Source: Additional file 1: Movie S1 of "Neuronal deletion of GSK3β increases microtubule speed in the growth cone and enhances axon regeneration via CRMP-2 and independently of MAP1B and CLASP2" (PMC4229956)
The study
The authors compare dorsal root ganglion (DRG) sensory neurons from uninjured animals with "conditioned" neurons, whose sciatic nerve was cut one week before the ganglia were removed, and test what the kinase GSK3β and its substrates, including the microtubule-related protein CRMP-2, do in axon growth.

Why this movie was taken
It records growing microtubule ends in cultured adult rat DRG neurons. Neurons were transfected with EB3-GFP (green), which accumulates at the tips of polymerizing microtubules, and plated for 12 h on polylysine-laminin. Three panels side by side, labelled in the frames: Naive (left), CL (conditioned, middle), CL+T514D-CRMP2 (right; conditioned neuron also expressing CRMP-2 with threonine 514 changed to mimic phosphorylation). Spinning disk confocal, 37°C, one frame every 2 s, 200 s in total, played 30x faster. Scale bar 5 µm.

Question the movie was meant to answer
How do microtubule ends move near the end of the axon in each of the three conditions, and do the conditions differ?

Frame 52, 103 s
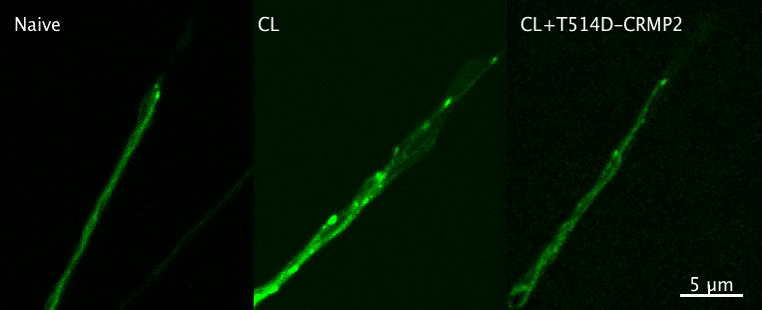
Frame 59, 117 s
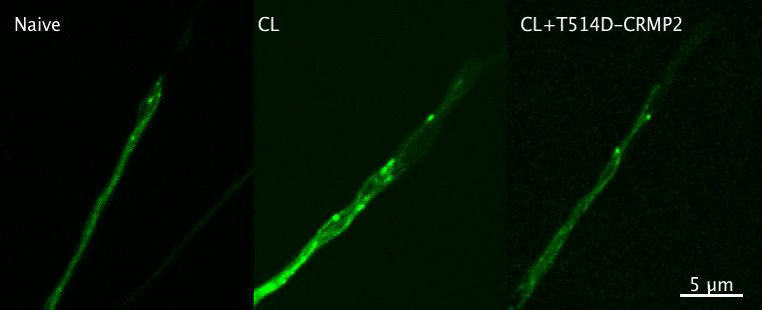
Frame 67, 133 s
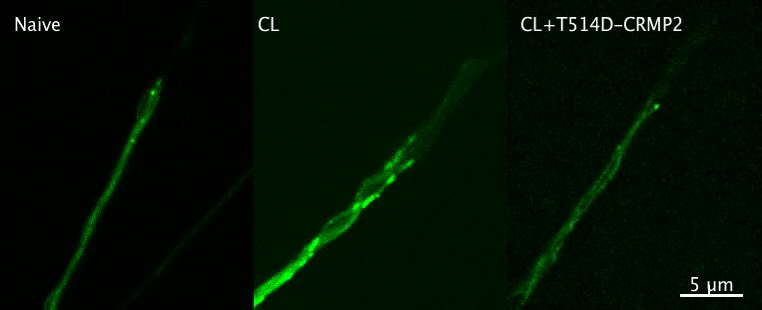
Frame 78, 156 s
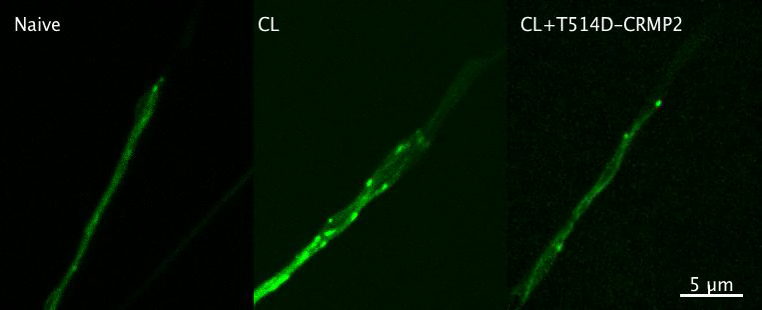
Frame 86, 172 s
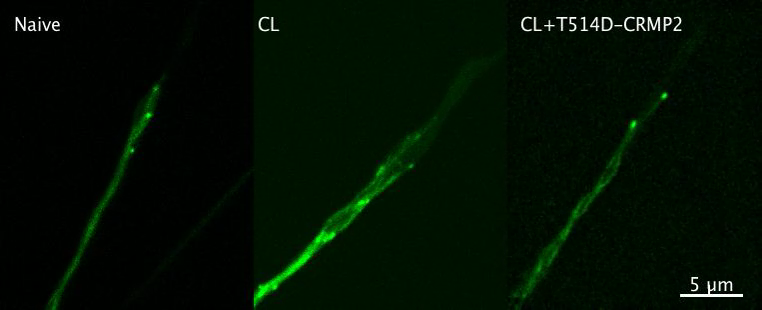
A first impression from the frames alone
The conditioned axon has the most active microtubule ends, yet its microtubule front falls back and does not re-invade. Seen: the foremost EB3 end reaches the base of the faint terminal region at about 95-103 s and is then lost. From about 131 s to the end, the front lies several micrometres behind that point and also behind its position at 0 s. Comets behind the front stay bright and mobile, and the faint terminal region does not visibly pull back. Inference: fast growth of individual ends is separated here from net microtubule advance, perhaps because catastrophes cluster in a distal zone. If so, entry into the terminal, rather than growth speed, would limit extension. Illumination stress or slow defocus of the tip could also produce the retreat, although bright comets just behind it argue against simple bleaching.

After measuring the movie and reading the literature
Microtubule ends withdraw from a still-standing axon tip
In one regrowth-primed rat sensory axon, growing microtubule ends entered the swollen terminal three times and then stopped about 4 µm short for the last 70 s while the terminal stayed in place; only one of two primed axons seen did this, and axons that were not primed did it too.

The decisive tests cannot be run here: there is no tubulin, actin or membrane label, no second light dose, and only two conditioned axons. What follows is about growing ends, because EB3 marks a microtubule only while it grows.

In the conditioned axon of this movie the retreat is real. The foremost end lies at a median 22.7 µm along the axon until 131 s and 18.6 µm after it; it is beyond the neck in 63 of 66 early frames and 0 of 34 late ones. The reader's sequence needs correcting. The pioneer end did not stop at the base of the faint terminal. It crossed to the far corner at about 10 µm/min, stayed some five frames and lost its comet at frame 53. Two more ends then entered, in frames 54-60 and 62-66. Only then does entry cease.

Bleaching and defocus do not explain it: shaft, terminal fill and edge sharpness hardly change, and comets behind the front keep their brightness and width. Two measurements limit the claim. Comet number falls somewhat at 10-17 µm, and weak signal beyond the neck persists at loose thresholds. The terminal stays put, while the neck loses signal and seems to narrow from about 2 to 1 µm.

It is not shown to belong to conditioned axons. Of two, one withdraws and the other, in Movie S2, advances about 16 µm in 770 s. The T514D panel beside it falls back about 4 µm. In other movies, 2 of 10 measured panels withdraw clearly, both naive; 2 do weakly and 6 do not. Counting Movie S1, clear withdrawal occurs in 4 of 10 panels imaged every 2 s and 0 of 3 imaged every 5 s, so light stress remains open, though one 2 s axon advances.

The paper reports faster comets and EB3 nearer the tip in conditioned neurons. In the text and figures I read it does not follow the front over time. A study of 783 DRG growth cones already found that polymerization parameters do not separate extension from retraction, so the general lesson is known. I favour ordinary fluctuation of the splayed array (about 55%), with light stress second (about 25%). Clustered catastrophes, a neck gate, and entry as the limiting step for extension are inference, untested here.

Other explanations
1. Light stress: about 25%. For: of the 10 measured panels imaged every 2 s (S1, S3, S5, S8), 4 withdraw clearly and 2 weakly, 3 hold and 1 advances; of 3 imaged every 5 s, none withdraws and 2 advance; comet number falls somewhat. Against: CL shows no bleaching or comet dimming; S5 lox/lox advances at 2 s. Cell, fluorophore, exposure and clip choice differ; untested.
2. A narrowing neck or contractile barrier blocks entry: about 12%. For: the neck narrows and ends stop just short of it. Against: neck signal falls from about 60 s (644 to 460) while ends still passed, so narrowing may follow microtubule loss. No actin label.
3. Defocus or bleaching of the tip: below 4%.
4. A conditioning-specific separation of growth speed from advance: below 4%. Against: 1 of 2 conditioned axons shows withdrawal, the other advances about 16 µm in 770 s, and unconditioned axons show withdrawal.

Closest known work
Nearest: PMC6056669 (opened by keyword): EB3 tracking in 783 mouse DRG growth cones; polymerization parameters do not differ between extension and retraction. Same: cell type, probe, 2 s interval, and that end dynamics do not set net movement. What is left: ends leaving a terminal that stays in place, with a thinning neck, in 1 conditioned rat axon.
PMC3705140 (opened by keyword): NG108-15 cells; folding actin bundles confine microtubules during a halt of extension. Differs: cell line, actin and lattice labels, visible folding.
PMC7347967 (opened by keyword): review; no matching observation in the passages.
Search abstracts only, not opened: PMC5312526 and PMC3907036 (end proteins prevent axon retraction); PMC5544698 (elongation follows bulk microtubule translocation).

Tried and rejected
Straight-line kymograph missed the bent terminal; a first curved version failed with a script error and was redone. Automatic comet linking gave implausible medians in the naive and T514D panels and was not used to compare conditions. Shrinkage of the pioneer shaft was too faint for a rate. Bleaching, defocus, saturation and splicing rejected as causes in CL. First fronts for S8 control and S8 WT picked up panel features and were repeated with a distal limit. Lower-threshold S2 CL fronts followed noise.

